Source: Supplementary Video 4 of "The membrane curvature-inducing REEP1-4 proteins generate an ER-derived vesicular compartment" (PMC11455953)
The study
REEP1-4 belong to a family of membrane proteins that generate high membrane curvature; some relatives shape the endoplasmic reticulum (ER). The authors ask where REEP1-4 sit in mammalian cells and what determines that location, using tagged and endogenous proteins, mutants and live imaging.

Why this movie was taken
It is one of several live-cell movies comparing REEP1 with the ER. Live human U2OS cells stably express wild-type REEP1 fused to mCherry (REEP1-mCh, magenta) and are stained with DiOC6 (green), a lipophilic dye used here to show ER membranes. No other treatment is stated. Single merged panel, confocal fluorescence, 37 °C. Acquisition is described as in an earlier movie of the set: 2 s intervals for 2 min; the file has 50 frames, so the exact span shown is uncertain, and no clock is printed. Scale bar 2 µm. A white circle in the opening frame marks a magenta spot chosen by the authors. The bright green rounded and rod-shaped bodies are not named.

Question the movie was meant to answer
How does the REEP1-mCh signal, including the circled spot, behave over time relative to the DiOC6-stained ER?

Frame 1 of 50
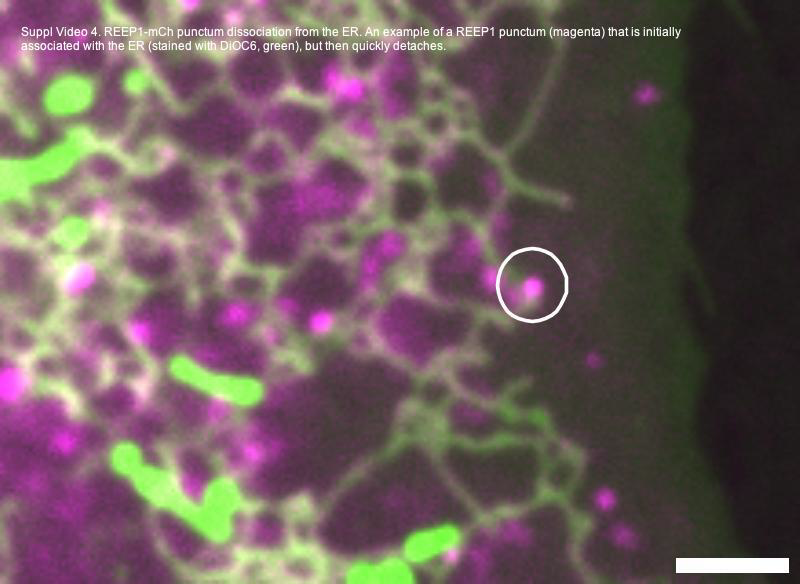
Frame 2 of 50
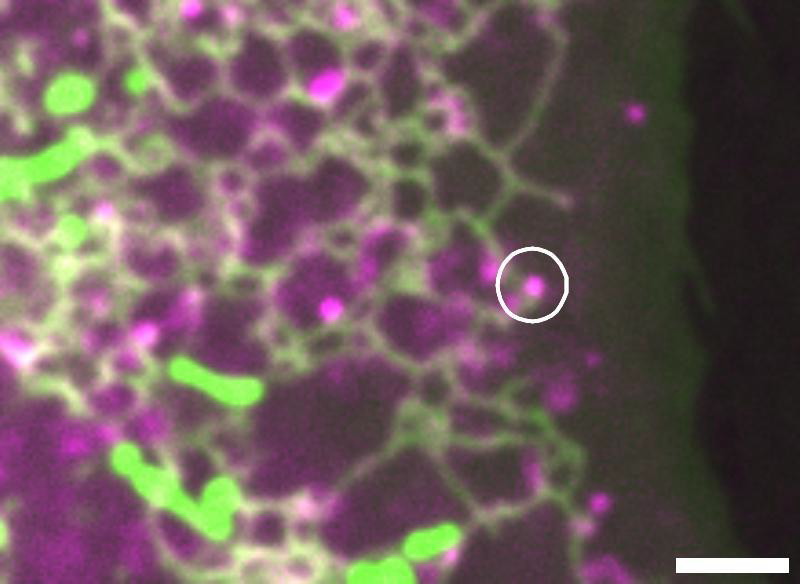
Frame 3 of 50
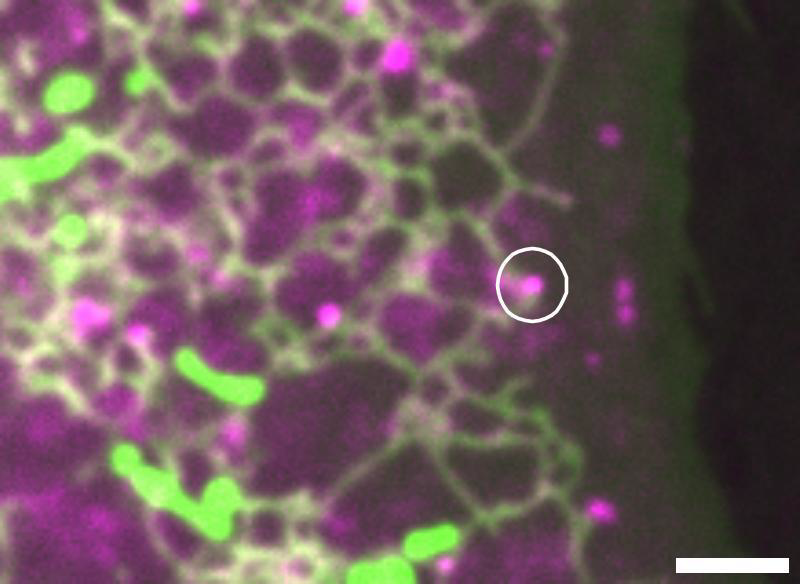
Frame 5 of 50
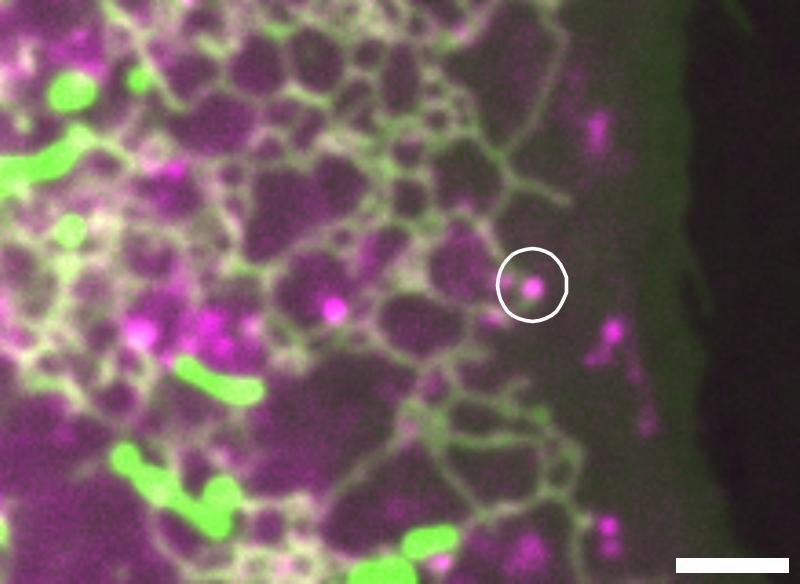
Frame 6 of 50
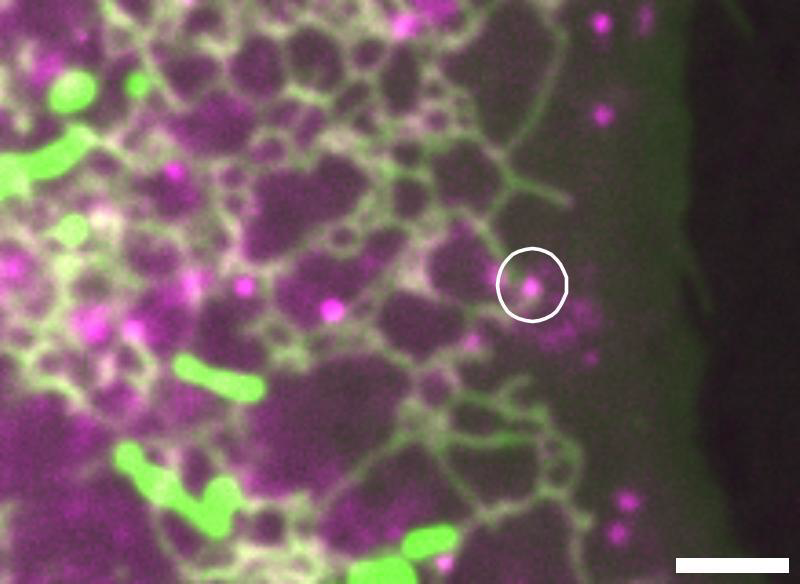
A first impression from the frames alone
An ER-docked REEP1 punctum appears to leave, return to the same ER site, then fade to the level of the tubule. Seen: a compact REEP1 spot stays at the apex of one ER loop through frame 20. In frames 22-24 the apex carries mainly dye, and a similar spot lies up to roughly 0.8 µm away on the inner side. In frames 26-30 a spot steps back, and by 31-34 it occupies the original apex. It then becomes paler and less distinct (36-50), until it barely stands out from the tubule. The punctum beside the round mitochondrion stays clear over the same period, which argues against uniform bleaching. Inference: the apex may be a preferred docking site, and the final fading could be REEP1 dispersing into ER membrane, which is closer to a fusion-like ending than anything the notes describe. Identity during the excursion is uncertain because a brighter body appears beside the site in frame 22. The notes record this punctum only as holding still.

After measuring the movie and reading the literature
REEP1 spot and dyed membrane shuttle together
In one event, a REEP1 spot on an ER loop moved almost 1 µm to neighbouring ER and back, and a small blob of dye-stained membrane moved with it, so it was probably an ER tip or small piece of membrane rather than a dye-free vesicle; its later dimming does not show fusion.

First, the limits. This is one event. The tests that would settle it (separate raw channels, a z-stack, faster frames, an ER-specific marker, photoconversion) cannot be run on this merged video, and the one test of fusion available, a gain of REEP1 in the flanking tubule, came out against it.

The question was whether a REEP1 punctum on a small ER loop leaves, returns and then dissolves into the tubule. The movement is real. The spot sits near the apex through frame 21, lies 0.9 µm to the left by frames 24-25 and is back by frames 30-31, in steps of at most 0.4 µm with no second comparable spot on the path. A single object is the simplest reading, not a proven one.

The reader thought the apex was left carrying mainly dye. The separated dye signal shows that the dye nub leaves as well: apex dye falls from about 89 to about 30 in frames 23-29, while dye rises at the spot's position. In frame 30 the stub is back. In a scan of 441 bright-punctum detections, 11 carried a dye gain, all at this site. Leakage between channels is excluded by 22 free puncta of equal brightness. Against a perfect match, dye and REEP1 peaks are 0.14-0.21 µm apart in five frames, and frame 26 is below the null limit.

The moving body is most likely an ER side-branch tip that swung across. In frames 24-25 no in-plane bridge to the loop is seen, so a detached piece remains possible. Video 2 shows a related one-way passage of a circled punctum between two ER junctions, and Video 3 a punctum on a growing tip; neither returns.

The fading is real but does not show fusion. Contrast falls from about 86 to 52 by frames 36-45. A punctum beside a mitochondrion does not fade, but the authors' circled punctum loses 30% while docked and tubule mCherry loses about 40% relative to cytosol. The last five frames are more compressed. Halving is within the spread of 22 docked sites in Video 1.

The paper already reports ER-attached, tip-travelling and released puncta, and proposes return by atlastin-mediated fusion (Fig. 1; Fig. 6h; Supplementary Fig. 2). ER-branch scission by reticulon is a known neighbour. What remains new is a single leave-and-return in which stained membrane moves with REEP1.

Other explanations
1) A truly detached dye-positive body, ER fragment or other organelle: about 25%. For: no bridge in f24-25. Against: a link out of plane or below detection would look the same. Far dimmer than the saturated mitochondria.
2) Two puncta (or two membranes) swap: about 10%. For: 2 s sampling, crowded field, offsets of dye and spot. Against: spot number conserved, small steps, dye leaves and returns too.
3) Dye-free REEP1 vesicle undocks and redocks (first reader): about 10%. For: continuous spot track, f25-26 dye gain weak. Against: apex nub vanishes for f23-29 and dye appears at the spot.
4) Bleed-through: rejected by 22 brightness-matched free puncta. 5) Drift: rejected, 0.4 px or less after the first frames.
Fade: bleaching contributes (tubule -42%, circled -30%, site -57%, but round-mitochondrion punctum 0%); defocus less likely since nub dye is stable; fusion or dispersal possible, but flank REEP1 fell.

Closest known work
Nearest: PMC11455953 (source, passages opened). Same: REEP1-mCh puncta on ER tips, travelling with a tip, and one release; Video 2 already shows a one-way passage between ER junctions. Left as new: one leave-and-return with the dye nub moving too.
PMC6876568 (passages opened): reticulon-driven scission of ER branches in COS-7, a possible origin for a detached piece. Differs: Rtnl1 overexpression, lumenal marker, no REEP1, no return in the passages read.
PMC5562884 (abstract only): yeast atlastin liposomes often tether stably without fusing; in vitro.
PMC7090928 (abstract only): ER tubules extended by motors or dynamic microtubule tips.

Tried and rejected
First reference seeds were misplaced ("mid" and "circled") and redone. Gaussian fits of early frames hit the width limit, so integrated intensity is not used. The first free-puncta dye test was contaminated by the drawn circle and redone. Automated persistence search gave few sites and no clean second excursion; docked-site fading in Video 1 is broad (last/first 0.42-1.15, 10-90%, 22 sites), so halving is within range. Step versus gradual fade (SSE 1209 vs 1713, an extra parameter) is not decisive. Not possible here: z-stack, faster frames, separate raw channels, ER-specific marker, photoconversion.

